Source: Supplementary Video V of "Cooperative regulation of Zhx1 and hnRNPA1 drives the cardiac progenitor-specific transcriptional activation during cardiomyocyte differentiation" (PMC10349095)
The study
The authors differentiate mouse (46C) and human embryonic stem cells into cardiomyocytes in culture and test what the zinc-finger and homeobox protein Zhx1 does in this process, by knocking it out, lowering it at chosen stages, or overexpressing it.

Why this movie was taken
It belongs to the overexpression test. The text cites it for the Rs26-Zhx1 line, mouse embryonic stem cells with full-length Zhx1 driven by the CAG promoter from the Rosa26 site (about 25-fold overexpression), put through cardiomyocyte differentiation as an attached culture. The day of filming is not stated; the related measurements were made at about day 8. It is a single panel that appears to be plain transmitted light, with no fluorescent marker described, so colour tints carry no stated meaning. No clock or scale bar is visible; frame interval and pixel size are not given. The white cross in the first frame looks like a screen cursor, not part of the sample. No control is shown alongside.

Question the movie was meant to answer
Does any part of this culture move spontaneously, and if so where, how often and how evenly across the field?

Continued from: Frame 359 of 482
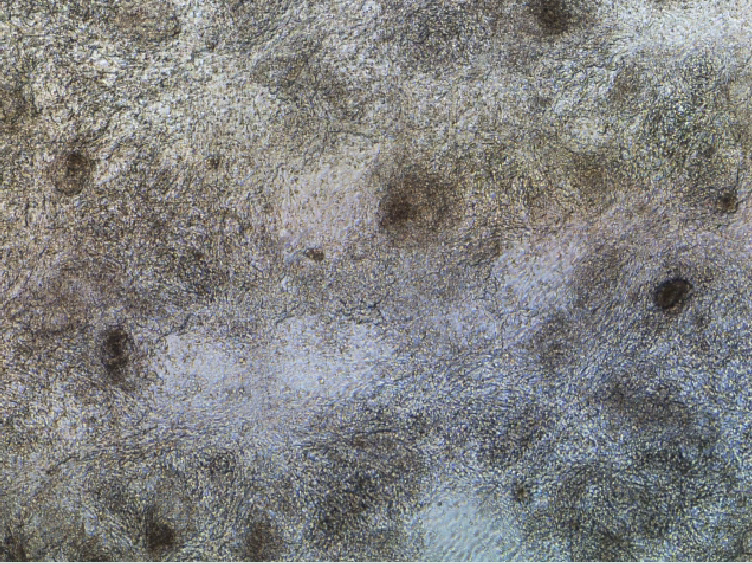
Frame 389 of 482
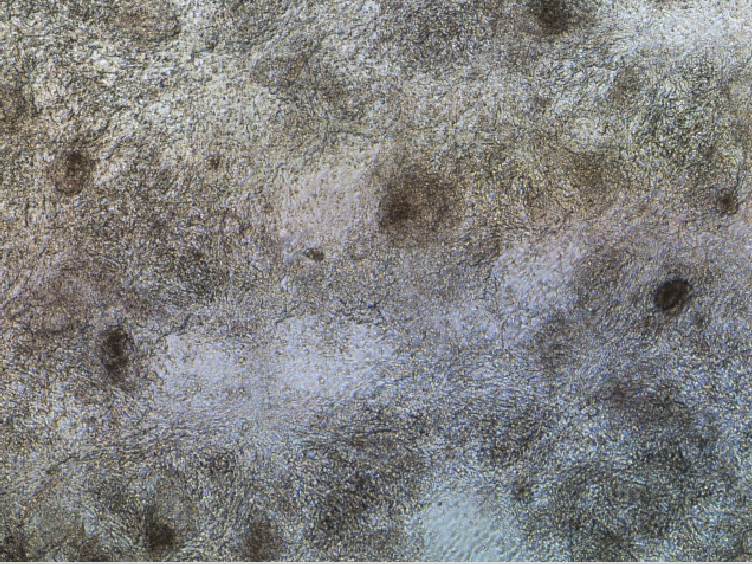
The two sides of the culture are now out of step. At frame 360 the lower-left group contracts, and the upper-left group follows at 364 to 368. The compact-body and upper-right groups do not answer: their cells stay slack, apart from a weak twitch at the outer margin of the compact-body group between 368 and 377. The left groups relax by about 379. At 385 the compact-body group contracts without them, starting near that same outer margin, and it is still tightening at 389.

This is the tenth left-side beat but only the start of the tenth on the compact-body side, because the opening beat and all since have matched until now; its latest gap is about 51 frames against about 39 on the left. If excitation normally passes from left to right, it has been blocked, or delayed by some 25 frames. The start at the outer margin fits better with a pacemaker of the compact-body group's own, in or just beyond that edge.

An image refresh cannot explain one side moving while the other stays still, then the reverse. The central mound and the paler stretches lie between the two sides, and weak coupling there is possible.

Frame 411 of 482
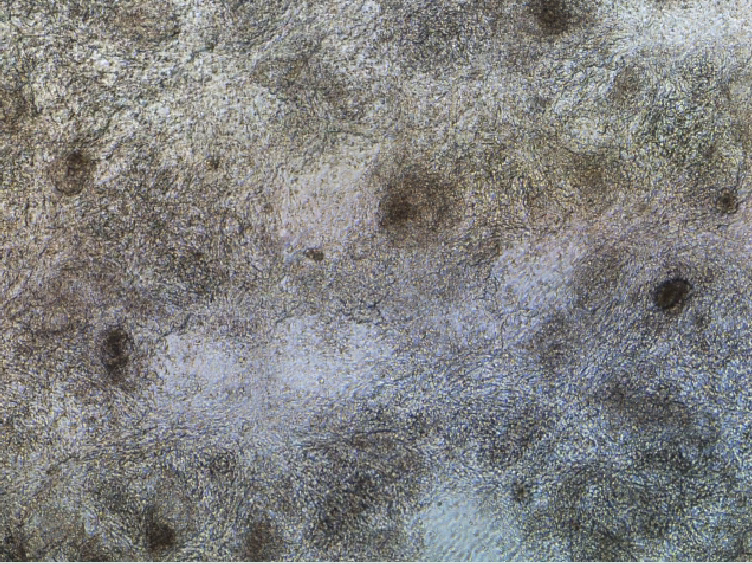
Two beats, one from each side, overlap in the sheet. At frame 390 the compact-body group reaches full shortening and the inner upper-right cells begin; by 394 the inner upper-right group is well shortened. At the same time the corner of the lower-left group fires, and by 398 the lower-left group and the outer upper-right cells are both contracting while the compact-body cells let go. The upper-left group follows at 402 to 407. By 411 the sheet is nearly slack.

The compact-body group again draws the small body by the thin patch toward itself by roughly half a cell's width and releases it, and the compact body follows with a smaller shift.

If this is muscle, one excitation started at the compact-body group's outer margin and spread up into the upper-right group, while another started in the lower left and spread up into the upper-left group. Opposite parts of the field can then contract together without sharing a trigger. Within each pair the order holds, so coupling seems good within a pair and weak between the pairs.

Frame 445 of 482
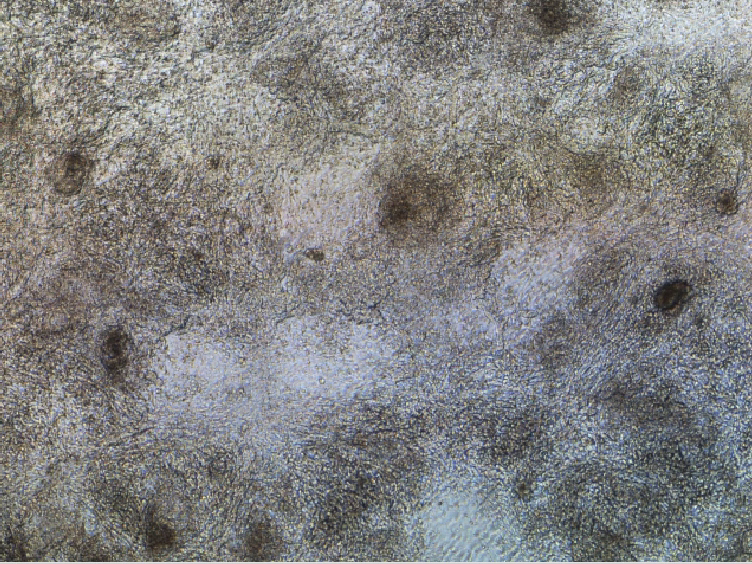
After a shared rest from about frame 415 to 432, the two sides start a beat together. At 433 the lower-left group and the outer margin of the compact-body group shorten at the same time, at opposite ends of the field with slack cells between them. At 437 both groups are fully engaged, the small body by the thin patch is drawn toward the compact-body cells, and the near edge of the upper-left group begins to shorten. The recording hardly renews from 437 to 445, so the long hold may partly be missing pictures.

Two simultaneous starts point to two pacemakers. If this is muscle, each reached threshold on its own clock: about 39 frames after its last beat on the left, about 50 on the compact-body side. Three left intervals have fitted roughly two on the other side since the ninth beat, so this coincidence is what two unequal rhythms would give when they come back into phase.

The upper-left group beyond its near edge and the upper-right group are still slack, as expected if excitation reaches them from the groups below.

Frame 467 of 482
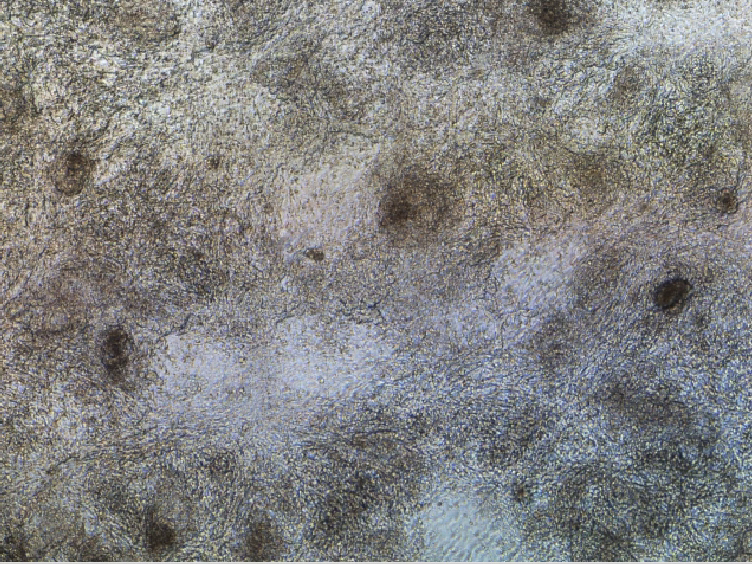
The beat now spreads into both upper groups and then ends everywhere. At frame 446 the upper-left group and the inner upper-right cells shorten together, while the lower-left and compact-body groups are loosening but still partly short, so nearly the whole sheet is engaged at once. At 451 the outer upper-right cells peak as the others relax, and by 456 the sheet is almost slack. It stays so to 467.

The compact body and the small body by the thin patch move apart during 446 to 453, back to their resting places, as the compact-body group between them lengthens. If this is muscle, calcium has fallen in that group, myosin has released actin, and tension stored in the stretched sheet restores its length.

Because the two lower groups started together at 433, the two upper groups also follow together. That supports the idea that each upper group is driven from the one below it. The near-synchronous beat shows that timing, rather than ability to contract, has kept the sides apart. The central mound remains the least mobile part.

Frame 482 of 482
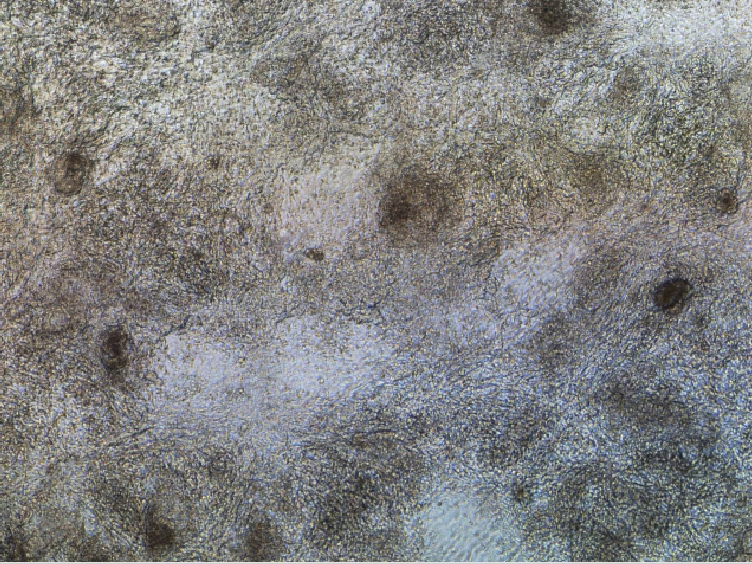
The lower-left group begins another contraction as the movie ends. The sheet is slack from frame 467 to 473. At 474 the corner of the lower-left group shortens, and by 478 the whole group and the near edge of the upper-left group have joined, holding to 482. The oval dense body at its border hardly moves. No relaxation is filmed, but the same cells have shortened and recovered twelve times before in this order, so this is the thirteenth start of the same beat.

The compact-body and upper-right groups are still at rest, 45 frames after the compact-body group's last full onset. If this is muscle, the left pacemaker has again reached threshold first, about 41 frames after its previous beat, and the slower side is still depolarising.

Over the movie, almost the whole Zhx1-rich sheet beats, in four groups with related but drifting rhythms. This is good evidence of contractile tissue. Staining for sarcomere proteins would confirm cardiomyocytes, and a control would be needed to show what Zhx1 adds.

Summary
Mouse embryonic stem cells overexpressing Zhx1 have formed a sheet that beats across almost its whole area. Four groups surround a nearly still central mound: an upper-right group, a compact-body group below it, a lower-left group under the oval dense body, and an upper-left group. Each shortens inward and recoils, and its cells return to the same places. The compact-body group starts near frames 4, 38, 85, 128, 172, 213, 256, 295, 334, 385 and 437, each time drawing the small body beside the thin patch inward by about half a cell's width. The groups contract in sequence, spread over about 8 to 30 frames.

In the first five beats the upper-right side moves before the compact-body group and the upper-left side moves last. From frame 213 the start shifts to the lower-left and compact-body groups, and the upper-right group follows. Later the left side beats faster: its contraction at 360 has no partner on the other side, and the two sides start together again at 433.

In known cardiomyocytes, pacemaker currents trigger a calcium rise, myosin pulls on actin, and gap junctions pass excitation on; calcium clearance then allows relaxation. None of this is measured here.

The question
The movie answers it: the culture moves spontaneously, repeatedly and widely. About 96% of the field shifts measurably in at least one beat, against 2% in rest frames. The lower-left group starts 13 contractions, the upper-left 12, and the compact-body and upper-right groups 11 each, counting those already under way at the start. Mean intervals are about 40 frames on the left, 43 in the compact-body group and 46 in the outer upper-right cells; without a frame interval this gives no rate per minute.

Movement is uneven in strength and timing. It is strongest in the compact-body group and weakest in the central mound, the thin cobbled patch and some paler stretches. Single groups, pairs or nearly all four may be contracting at once. The recorded picture renews only about every four frames, so shorter delays are unresolved. Cardiomyocyte identity, and what Zhx1 contributes, remain unanswered without markers or a control.

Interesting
1. Leadership of the beat seems to change. The cells above the central mound start most early beats, and the lower-left and compact-body groups start those from 213. Competing pacemakers with similar rates would explain this; in human stem-cell-derived sheets the source was stable over 20 minutes and moved over days [PMC5339708]. Confidence is high for the change in order, moderate for pacemakers as its cause. Voltage or calcium mapping of a larger field, then ivabradine, would test it.

2. The two sides may be only weakly coupled. The lag from the lower-left to the compact-body group grows from about 4 to 13 frames, then one left beat goes unanswered. Slowing conduction ending in block would do this, but so would two independent clocks; the compact-body group's starts at its outer margin favour its own pacemaker. Confidence is high for the mismatch, low for its cause. Pacing one side while mapping calcium, then connexin 43 staining at the border, would test it.

3. The quiet centre may steer the wave. In most early beats the contraction goes round it, and the upper-left group waits although the first active cells lie beside it. The centre could be non-muscle tissue or muscle too thick to show movement, and a wave re-entering round it is possible, although the uneven pauses make this less likely. Confidence is moderate for the path, low for the cause. Calcium mapping with troponin T staining of the same field would test it.

